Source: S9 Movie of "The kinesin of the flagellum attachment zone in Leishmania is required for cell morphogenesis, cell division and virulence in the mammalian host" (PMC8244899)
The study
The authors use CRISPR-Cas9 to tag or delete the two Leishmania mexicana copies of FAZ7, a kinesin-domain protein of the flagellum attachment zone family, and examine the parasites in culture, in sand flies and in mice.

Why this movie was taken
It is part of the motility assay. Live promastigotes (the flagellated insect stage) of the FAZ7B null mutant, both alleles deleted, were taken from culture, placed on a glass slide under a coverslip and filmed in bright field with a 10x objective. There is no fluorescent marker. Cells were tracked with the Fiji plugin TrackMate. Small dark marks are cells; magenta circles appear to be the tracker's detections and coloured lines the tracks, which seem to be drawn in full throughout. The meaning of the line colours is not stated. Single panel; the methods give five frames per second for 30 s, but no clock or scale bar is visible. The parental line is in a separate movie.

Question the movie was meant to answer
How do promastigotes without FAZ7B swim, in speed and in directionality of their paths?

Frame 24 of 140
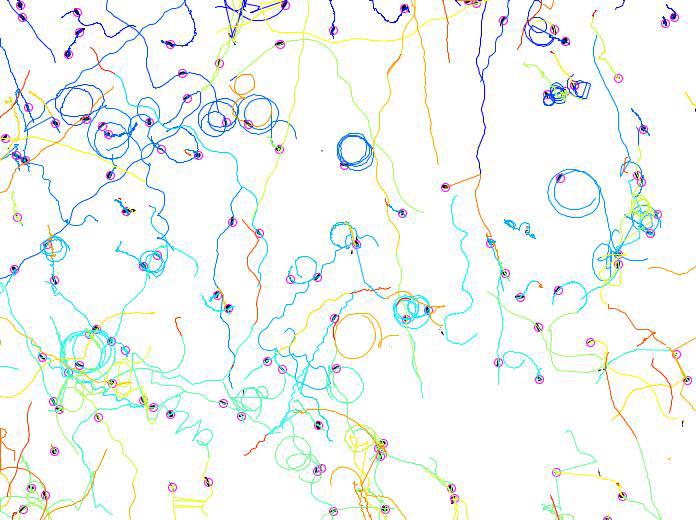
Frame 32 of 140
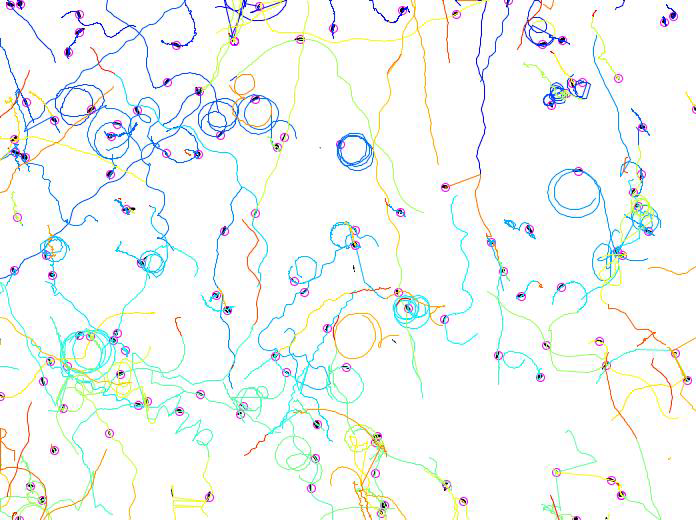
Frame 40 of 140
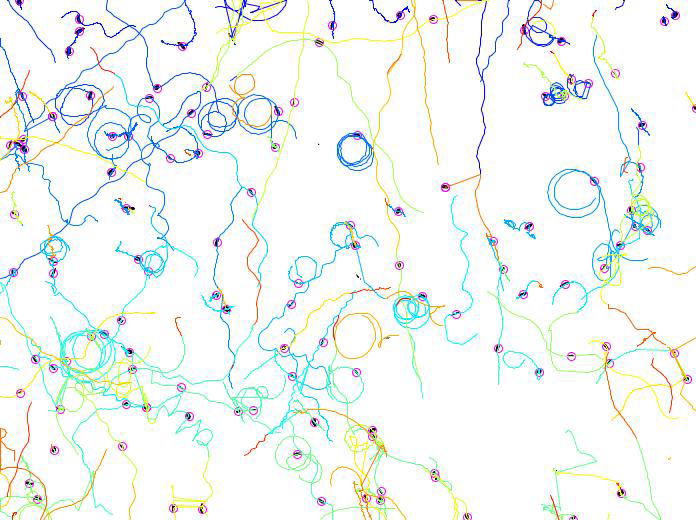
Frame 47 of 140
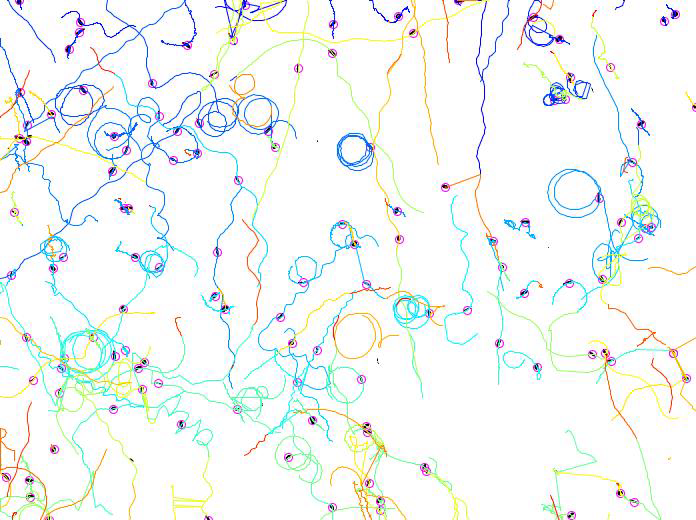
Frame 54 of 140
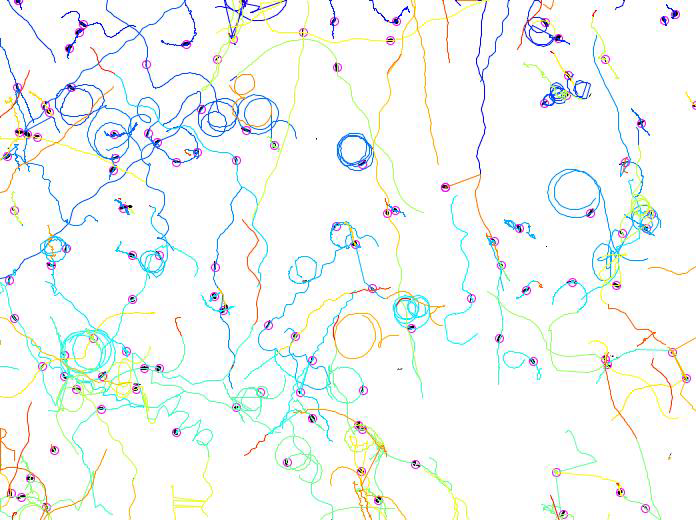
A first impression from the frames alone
The zigzag path opens toward loops, as a tilting helix would. Turning points recur about every 8 s (one side near frames 39, 81 and 119; the other near 56, 98 and about 136). Early turns include near-stops and sharp reversals, but the turn near 119 is an open curve without a halt and the last one loops back. Advance between the last two left-hand turns also looks smaller than between the earlier two. A helical path first seen side-on, whose axis then tilts toward the viewer, would change from zigzag to loops in this way. If so, zigzag swimmers and circlers may be the same motion seen from different directions. Stop-and-turn swimming gives no reason for a steady opening.

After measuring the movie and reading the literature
One zigzagging Leishmania cell ends in a loop
One Leishmania cell lacking FAZ7B (1 of 43 swimming tracks) zigzags about every eight seconds and then loops; its path does not open steadily, and a flat corkscrew path whose direction bends fits it better than the proposed steadily tilting one, though depth was never measured.

The decisive test, depth, cannot be made on this movie, and the testable form of the claim, a steadily tilting helix, failed. What remains concerns one cell: 1 of 43 motile tracks in S9 with repeated sharp reversals.

That cell, without FAZ7B, swims a zigzag in the lower left and ends in a loop. I re-tracked it from its ring and checked it by eye. Same-side turns recur every 35-42 frames, about 8 s. It nearly stops, in projection, at 4 of 7 turns, and only the last left-hand turn changes sense.

The steady opening is not there. The right-hand turn at frame 40 is about as open as the one at 119, with a sharp one at 80 between. Openness runs 0.28, 0.04, 0.06, 0.34, 0.57. Advance falls between left-hand turns only.

A tilting helix leaves 2.43 px of error and predicts unseen frames to only 5.8-6.7 px, although the same fit recovers simulated tilting helices at about 0.7 px. A helix of constant tilt whose axis bends within the image plane does better with the same number of parameters: 1.80 px, and 2.2-3.3 px on unseen frames. It also gives the final loop. So the loop can come from a bending axis rather than a change of viewing angle.

Several measurements go against this reading. The fit is above noise. It was chosen among several. It misjudges the sharpness of two right-hand turns. The loop leg is slower at its peak than earlier full legs, and apparent length does not shorten at turns. In the last window drift is 35 degrees from perpendicular. Planar swimming with pauses, in which the flagellum rotates the cell, was not fitted and remains open.

That zigzaggers and circlers share one motion is weakly supported. Eight other S9 tracks circle at 39-72 frames per turn, bracketing the zigzag period of 40, but all have larger radii, 13.6-28.6 px against 9.7. The parental movie gave one irregular, uncertain candidate among 28. Nothing ties the behaviour to FAZ7B.

The source paper plots only average speed and directionality and no description of path shape was found. Wheeler already describes L. mexicana paths as wide, flat, disturbed helices, and holography shows corkscrews around a gently curving axis. This is one more example of known swimming. The raw movie without overlays, or depth-resolved tracking, would separate helix from pauses.

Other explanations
1. Steadily tilting helix, the reader's model (about 5%). For: it can turn zigzag into loops, and full-fit speed correlates with observed speed (0.68). Against: 2.43 px error, while simulated tilting helices are recovered at 0.66-0.71 px; held-out error 5.8-6.7 px, while the simulated control (frame 95 cut) predicts at 0.73-0.96 px; closes before it opens. The control used ideal constant-rate motion with white noise.

2. Planar stop-and-turn, with beat reversal rotating the cell (about 25%). For: near-stops at 4 of 7 turns, 0.6-1 s each; L. mexicana shows occasional sharp direction changes linked to beat reversal, and the asymmetric beat rotates the cell with fixed polarity. Left turns of -153 to -173 degrees could equally be clockwise turns of 187-207 degrees, giving one sense throughout. Loop speed below leg speed also suits it. Against: it does not by itself give a regular period; turns 40 and 119 have no halt. I fitted no planar model, so it has not been beaten by number.

3. Abnormal or dividing mutant cell (about 7%). The mutant has longer flagella and bodies on average (Fig 4); not resolvable for this cell.

4. Tracker error or stage drift (about 3%). The dark cell stays in its ring, and 0 of 42 other tracks share the repeated reversals.

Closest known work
Nearest: PMC5308837 (Wheeler 2017, opened). Same: L. mexicana filmed at 5 Hz in 2D; paths read as wide, flat helices of low directionality, distorted by Brownian motion and interrupted by beat reversals; low torsion gives circular paths; 2D projections of simulated helices compared with tracks. Its curvature rate for simulations, 0.6 +/- 0.2 rad/s, is near the 0.78 rad/s here. Differs: no single zigzag-to-loop track in the passages read; its FAZ-related perturbation is in T. brucei; little L. mexicana body rotation was seen over 1-3 s.

PMC8238501 (Findlay et al. 2021, opened). Same: 3D holography shows procyclic L. mexicana on slow corkscrew-like paths around a gently curving axis, which is essentially the best-fitting model here. Differs: no FAZ7B mutant, true depth data.

PMC7595685 (opened at passages): fixed-polarity asymmetric beat rotates the cell; basis of the planar rival.

PMC6333917 (abstract only): simulated boundary behaviour.
PMC6442623, PMC6615630 (hits only): FAZ and motility mutants.

Left as new: one 2D mutant track going from zigzag to loop, compatible with a curving-axis helix.

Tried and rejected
- Helix fits: fixed, in-plane drift (linear, quadratic), tilt, tilt plus changing rate, all terms. None reaches noise. Linear in-plane drift did no better than a fixed axis on the full track (2.50 against 2.53 px). The 13-parameter fit (1.62 px) has implausible tilt swings (93, 252, 259, 89 degrees).
- Held-out prediction: fixed, linear-drift and tilting models fail; only the quadratic in-plane bend predicts usefully.
- Darkness and apparent length as depth or foreshortening cues: length 5.8-7.2 px at turns against 5.9-7.0 px on legs. No consistent shortening, which a depth turn should give; overlays hide part of the body, so inconclusive.
- Rotational-diffusion simulations.
- Search for a second case in S9 and S8: none secure.
- Match to circlers: period partly, radius not.
- Not run: planar stop-and-turn fit; depth tracking (impossible here).

